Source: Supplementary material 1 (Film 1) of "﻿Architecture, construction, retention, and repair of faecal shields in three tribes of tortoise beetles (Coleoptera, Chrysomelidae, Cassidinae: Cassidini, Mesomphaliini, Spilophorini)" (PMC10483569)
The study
The authors use field observation, rearing, dissection, photography and film to study how tortoise beetle larvae build, carry and repair shields of their own faeces and cast skins (exuviae), held on paired caudal processes at the rear of the body.

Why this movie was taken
It documents a live larva of Cassida sphaerula (South Africa) with its shield. Single colour view under magnification, no stain or label; larvae were kept indoors on leaves of the host Arctotheca prostrata. The dark brown-black mass is the shield; the pale body beneath has a fringe of lateral projections (scoli). The surface is presumably a host leaf. Real-time speed, length given as "1.21 mins" (probably 1 min 21 s). No clock or scale bar. The larval instar, any prior manipulation and the exact camera (probably a stereomicroscope with a digital eyepiece camera) are not stated for this film.

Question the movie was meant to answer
What, if anything, does the larva do with its shield, and how does the shield's position relate to the body over time?

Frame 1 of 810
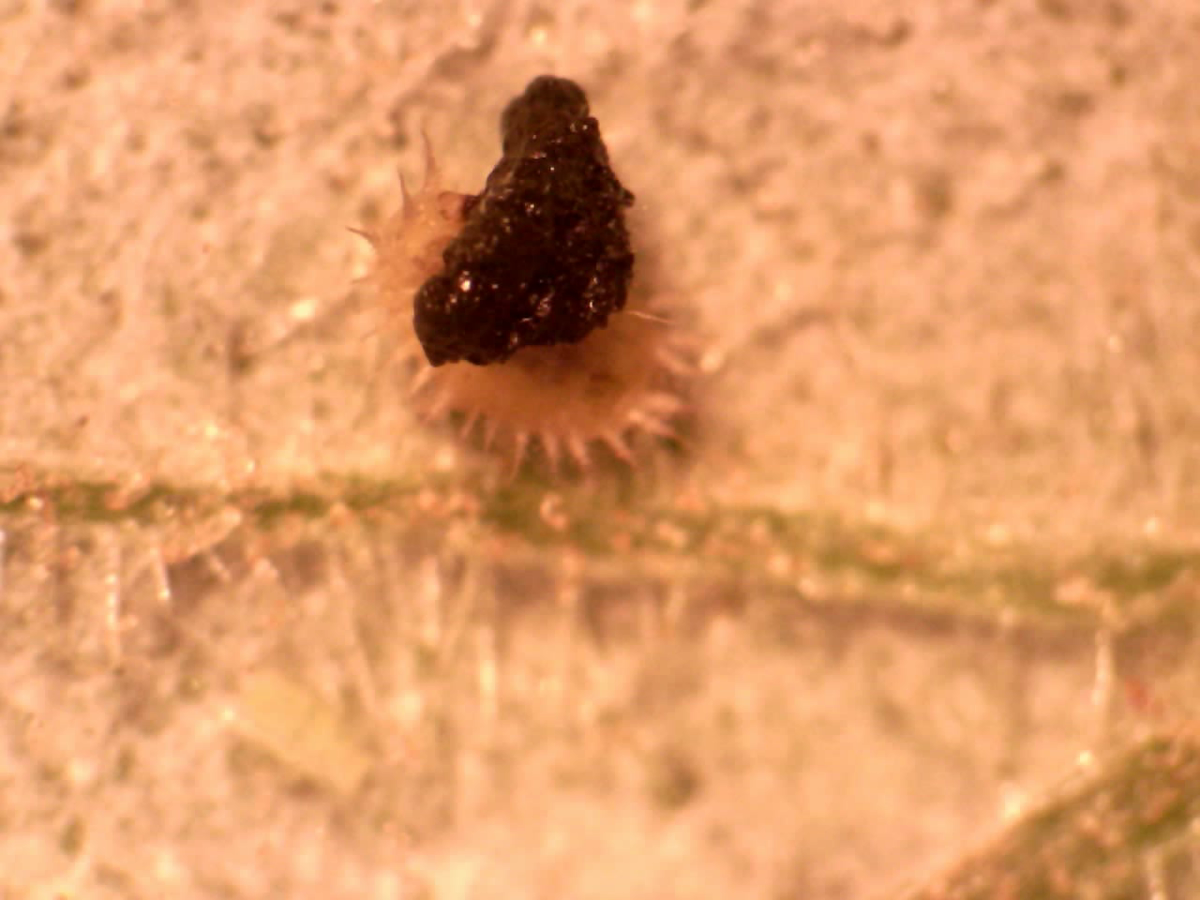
The larva of *Cassida sphaerula* carries a defensive structure made from its own waste, and the film asks how it positions or uses it. In tortoise beetle larvae generally, a telescopic anus attaches faeces to paired caudal processes, which can also hold the nested cast skins from earlier moults (PMC12475907). The processes probably do not swing the load by joints of their own, so muscles flexing the last abdominal segments, with haemolymph pressure, probably raise, lower or tilt the shield. Such faecal structures can act as a physical and chemically enforced barrier to enemies (PMC12475907), while the scoli guard the body margin.

Here the larva holds the shield low over its back, hiding most of the trunk and leaving only two margins exposed. A short brownish stub enters the shield beside the longer, more widely spaced scoli, so that end is probably the rear, and the densely fringed margin across the body is probably the front; the head and legs are not visible. The lumpy, glistening mass rivals the body in size, and its wet look suggests moist faeces, though a dried coating could also shine. One frame cannot show whether this is a resting posture or a moment within a movement.

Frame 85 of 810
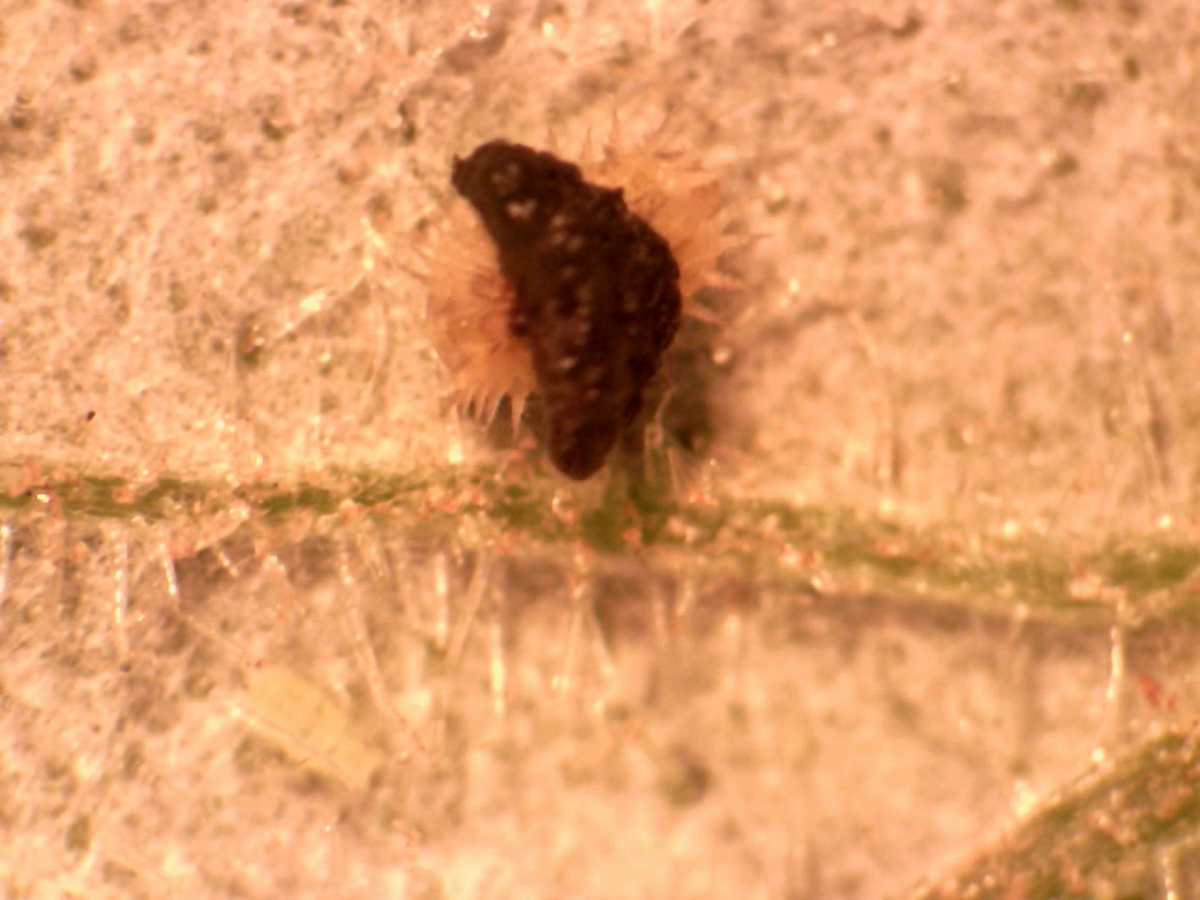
The larva turns on the leaf and carries its shield with it, after holding almost still for about three seconds. The leaf vein stays in place while the densely fringed margin sweeps round the body, so the animal itself is moving. The stubbed end shifts much less, as expected if hidden thoracic legs step sideways and swing the front about the rear; this supports the earlier provisional front–rear assignment.

The shield turns the same way but apparently less than the trunk, ending more squarely across the back with both body margins exposed. It does not simply ride along: partway through the turn it jerks rearward over the base scoli and forward again within about half a second, while the front fringe scarcely moves. Muscles of the last abdominal segments therefore probably drive the shield during the turn, although passive lag or changed tilt could explain part of the slower rotation. The shield keeps its lobed outline, so it behaves as one cohesive load. Its lost glisten partly reflects a focus shift toward the leaf, not necessarily drying. No attacker is visible, so this could be ordinary reorientation or a response to disturbance.

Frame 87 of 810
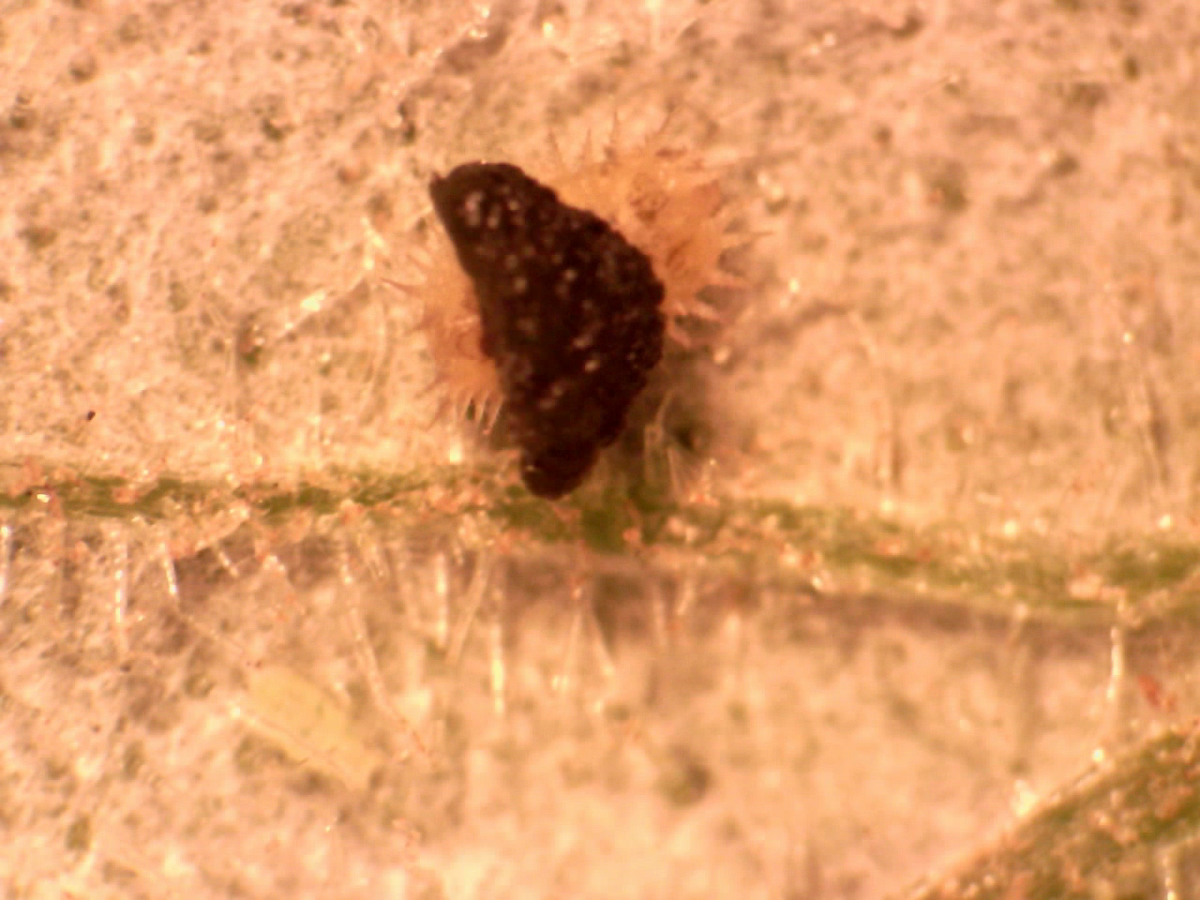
The larva moves its shield relative to its own body while the trunk stays almost in place. Within about two-tenths of a second, the shield slides toward the stubbed, probably rear, margin, covering more of it and exposing more of the opposite, probably front, margin. The leaf hairs and vein have not moved, so this is the animal's action. The scoli beside the stub shift the same way but less, which suggests that the abdomen tip bends or extends while the legs keep their hold, probably as muscles let the caudal processes swing partly back.

The shield also shows a broader face, and its surface grains look sharper while the leaf's focus barely changes. That suggests a change of tilt or height, perhaps a lowering toward the leaf. The mass moves as one piece, supporting a firm attachment. Like the short jerk during the turn, this shift points to active control of the shield, now without any turning of the trunk, though whether it is a defensive flick or a postural adjustment is unclear.

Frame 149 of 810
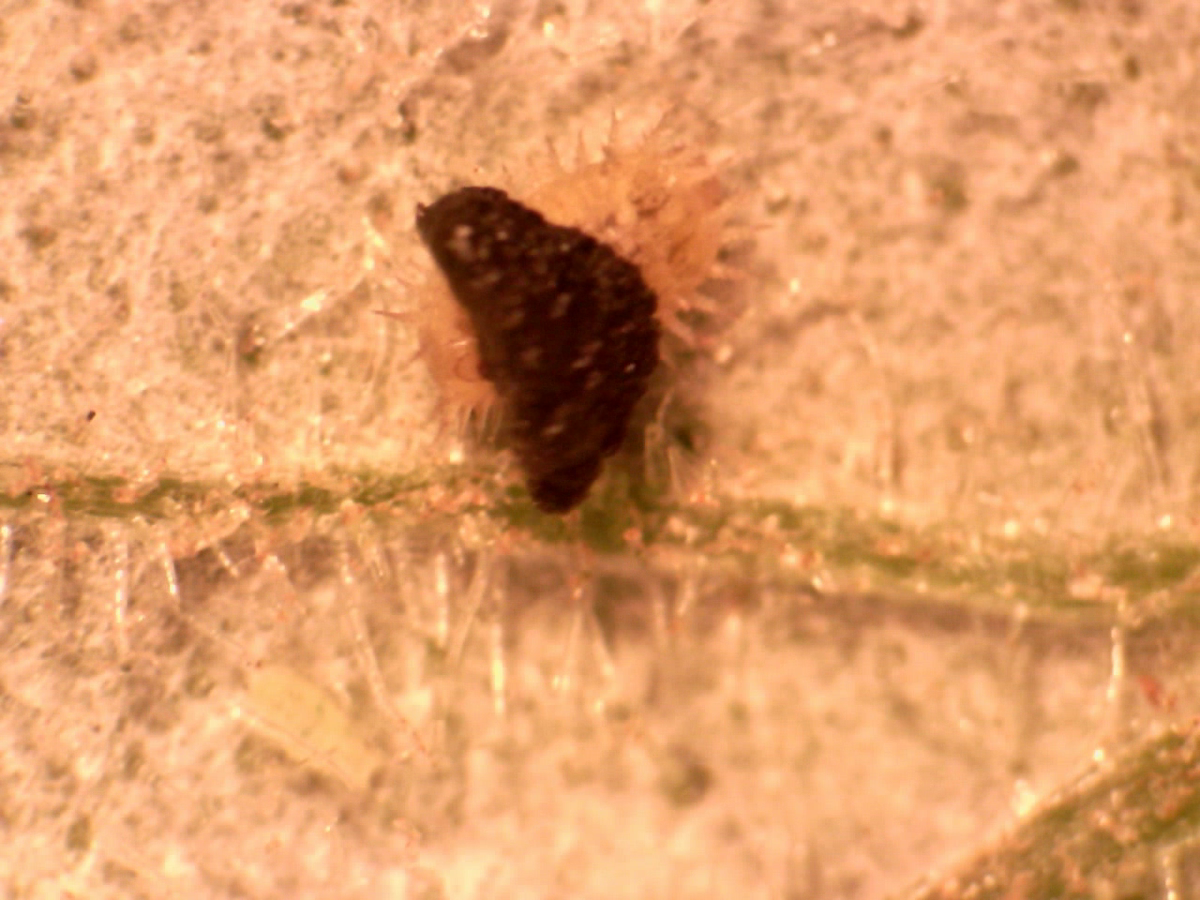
The larva partly takes back its rearward swing within about a second, uncovering the stub again, then holds the shield nearly over its back for several seconds. Such a brief excursion fits a flick better than a lasting change of carriage.

During the hold the shield creeps sideways toward the leaf vein, and the scoli at the probable rear margin drift the same way while those at the front barely move. The abdomen is therefore probably bending slowly sideways and carrying the caudal processes with it, while the thoracic legs keep their grip.

At the end the larva moves the shield quickly again: its surface grains smear into short streaks along the body's front–rear direction, while the leaf hairs and body scoli stay comparatively sharp. The smear is weaker at the end farther from the vein, so the load may be pivoting or rocking as well as sliding. Brief contractions of the last abdominal segments could drive this; repetition without a visible attacker leaves the trigger, perhaps touch or air movement, unknown.

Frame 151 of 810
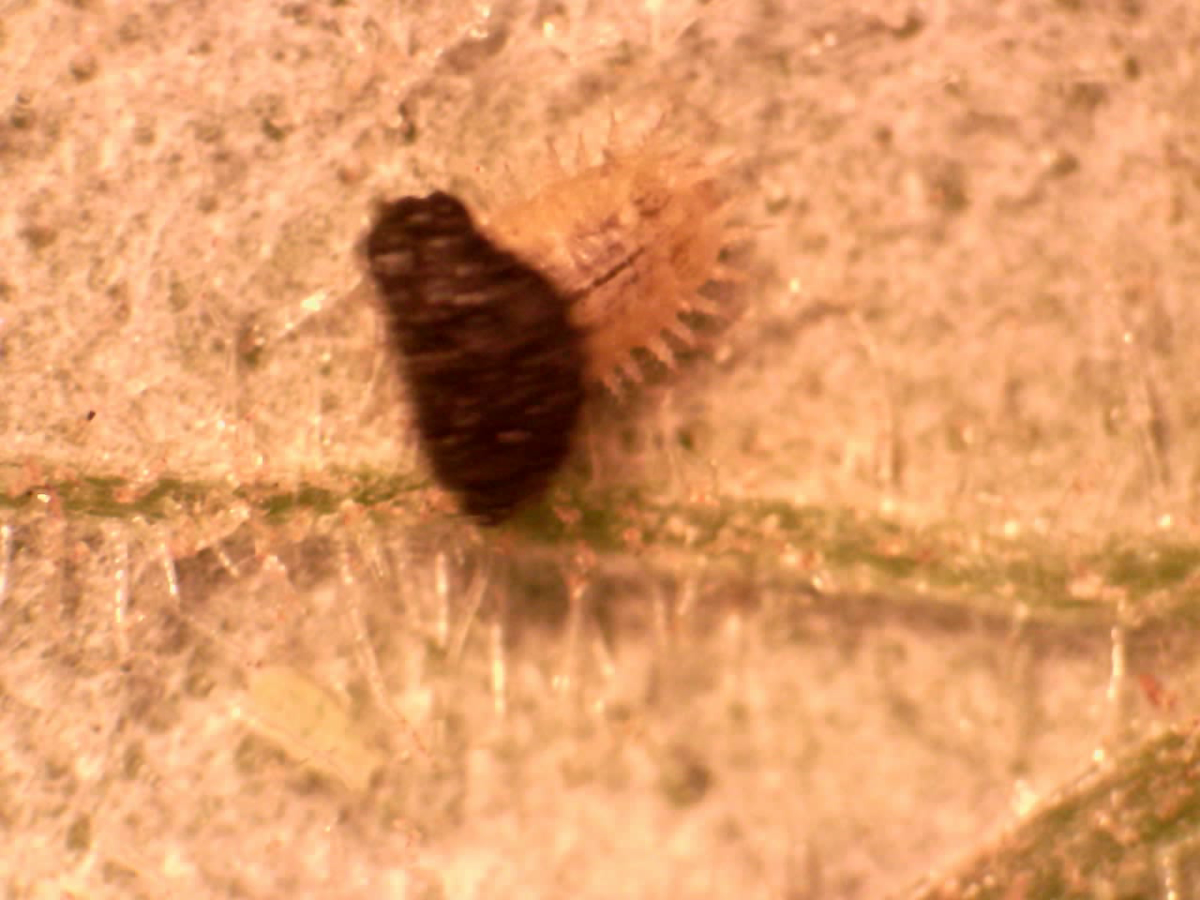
The larva swings its shield rearward in about two-tenths of a second, uncovering much of its back while its front stays anchored. The front fringe of scoli barely moves against the leaf hairs, but the shield now hides the rear margin and stub. Muscles of the last abdominal segments are probably swinging the caudal processes back, while hidden legs hold the leaf.

Both ends of the shield travel a similar distance, so this is mainly a whole-load swing; that weakens my earlier suggestion of a marked sideways pivot. The broader face suggests some change of tilt. Grains remain streaked throughout the mass, so it is still moving in this frame, without visibly breaking up.

The uncovered trunk shows a thin dark line along its long axis, perhaps the dorsal vessel, gut contents or a cuticular fold. In other tortoise beetles, shield swings can fend off attackers, but each swing also briefly exposes the back, and no attacker is visible here.

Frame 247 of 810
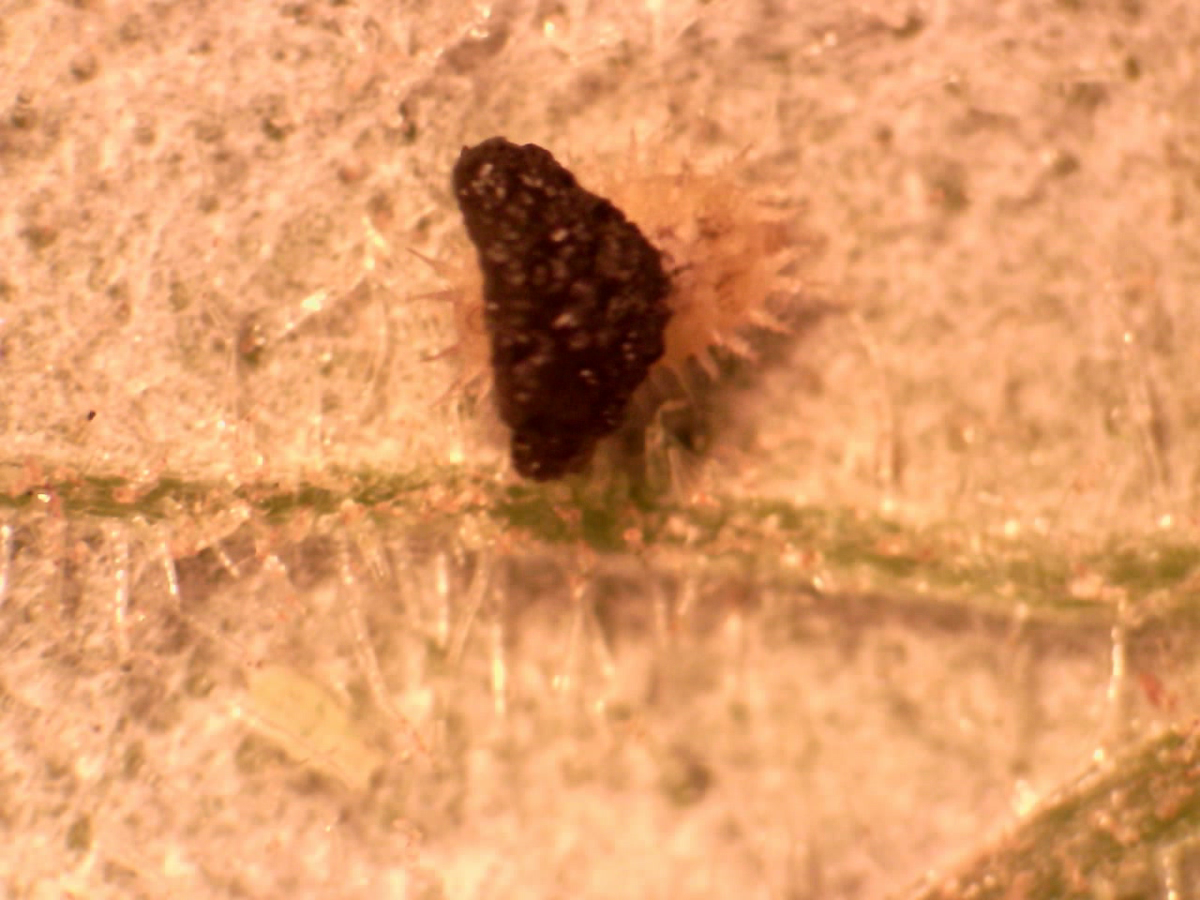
The larva completes its rearward swing, lifts the shield back over its body within about three seconds, and then holds it there. At the swing's farthest sampled point the load lies behind most of the trunk and looks narrower, so the caudal processes have probably tilted as well as moved back. Muscles flexing the last abdominal segments then probably return it; the mass keeps its lobed outline and sheds nothing visible.

The bared back carries two dark lines flanking a paler band, so the single line noted earlier is one of a pair, perhaps cuticular markings or the edges of an internal organ.

The front fringe also shifts slightly forward and round as the shield returns, so the larva probably takes a small step or stretches, rather than staying fully anchored. After holding nearly still for several seconds, it eases the shield partly rearward again, re-covering its base. The repeated return to the back suggests that this is the resting carriage, with swings as brief departures; their trigger remains unseen.

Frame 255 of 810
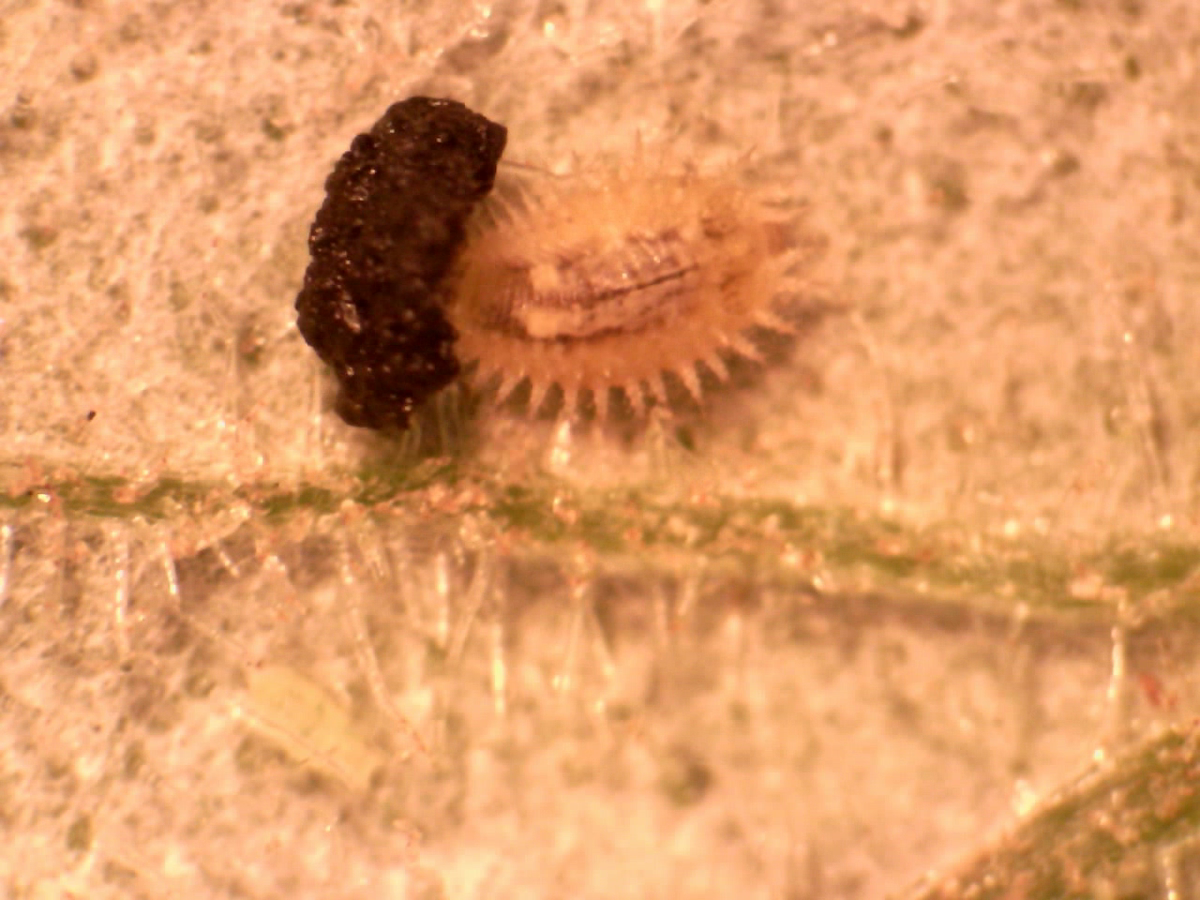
The larva swings its shield off its back again, in a gentle lead-in followed by a fast stroke. For about four-tenths of a second the load edges rearward over the base scoli. It then sweeps back over the next four-tenths, mostly in the first two, when its centre travels about a quarter of the body length and its grains streak along the body axis. The grains are sharp again by the end, so the stroke has slowed or stopped. The partial easing noted last time was therefore probably the start of this swing.

The shield's bulging edge, which faced the front, is replaced by a hollowed one, and the bulge now faces rearward. The load has probably been tipped upright or beyond on its caudal processes, by muscles of the last abdominal segments, rather than simply slid back. The front scoli shift forward by only about one per cent of body length against the leaf, so the hidden legs probably hold firm.

Almost the whole back is bare, showing segmental ridges and two pale patches beside the dark lines, possibly fat body or cuticular markings. Still no attacker is visible.

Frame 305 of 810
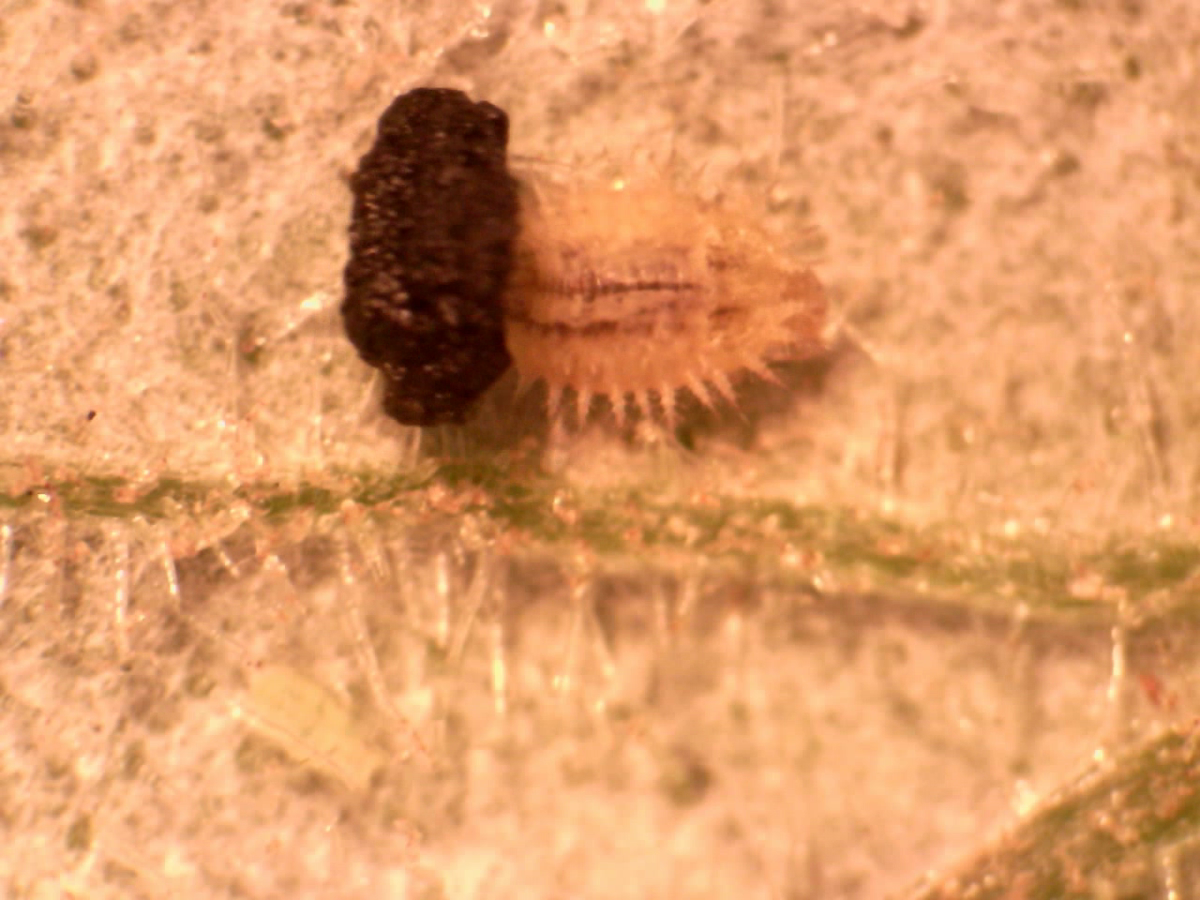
The larva keeps its shield tipped behind it for about four seconds, then starts to swing it back. This excursion is longer than a brief flick, so muscles of the last abdominal segments probably hold the caudal processes in place, although the load might also rest on the leaf hairs. Early in the hold, a reddish-brown strip shows at the shield's hollowed edge, possibly cast skin or the base of the processes. It disappears as the shield eases forward.

Meanwhile the trunk turns slightly, its dark lines swinging round, and the front tapers into a blunt brownish lobe beyond the scoli. This is probably the head or front of the thorax stretching forward or rising, and it strengthens the front–rear assignment. It could be probing, feeding or preparing to step, but no mouthpart movement is visible.

At the end the shield covers the pale patches, its face broadening and grains streaking along the body axis, which fits a fast return stroke caught midway. The mass remains intact.

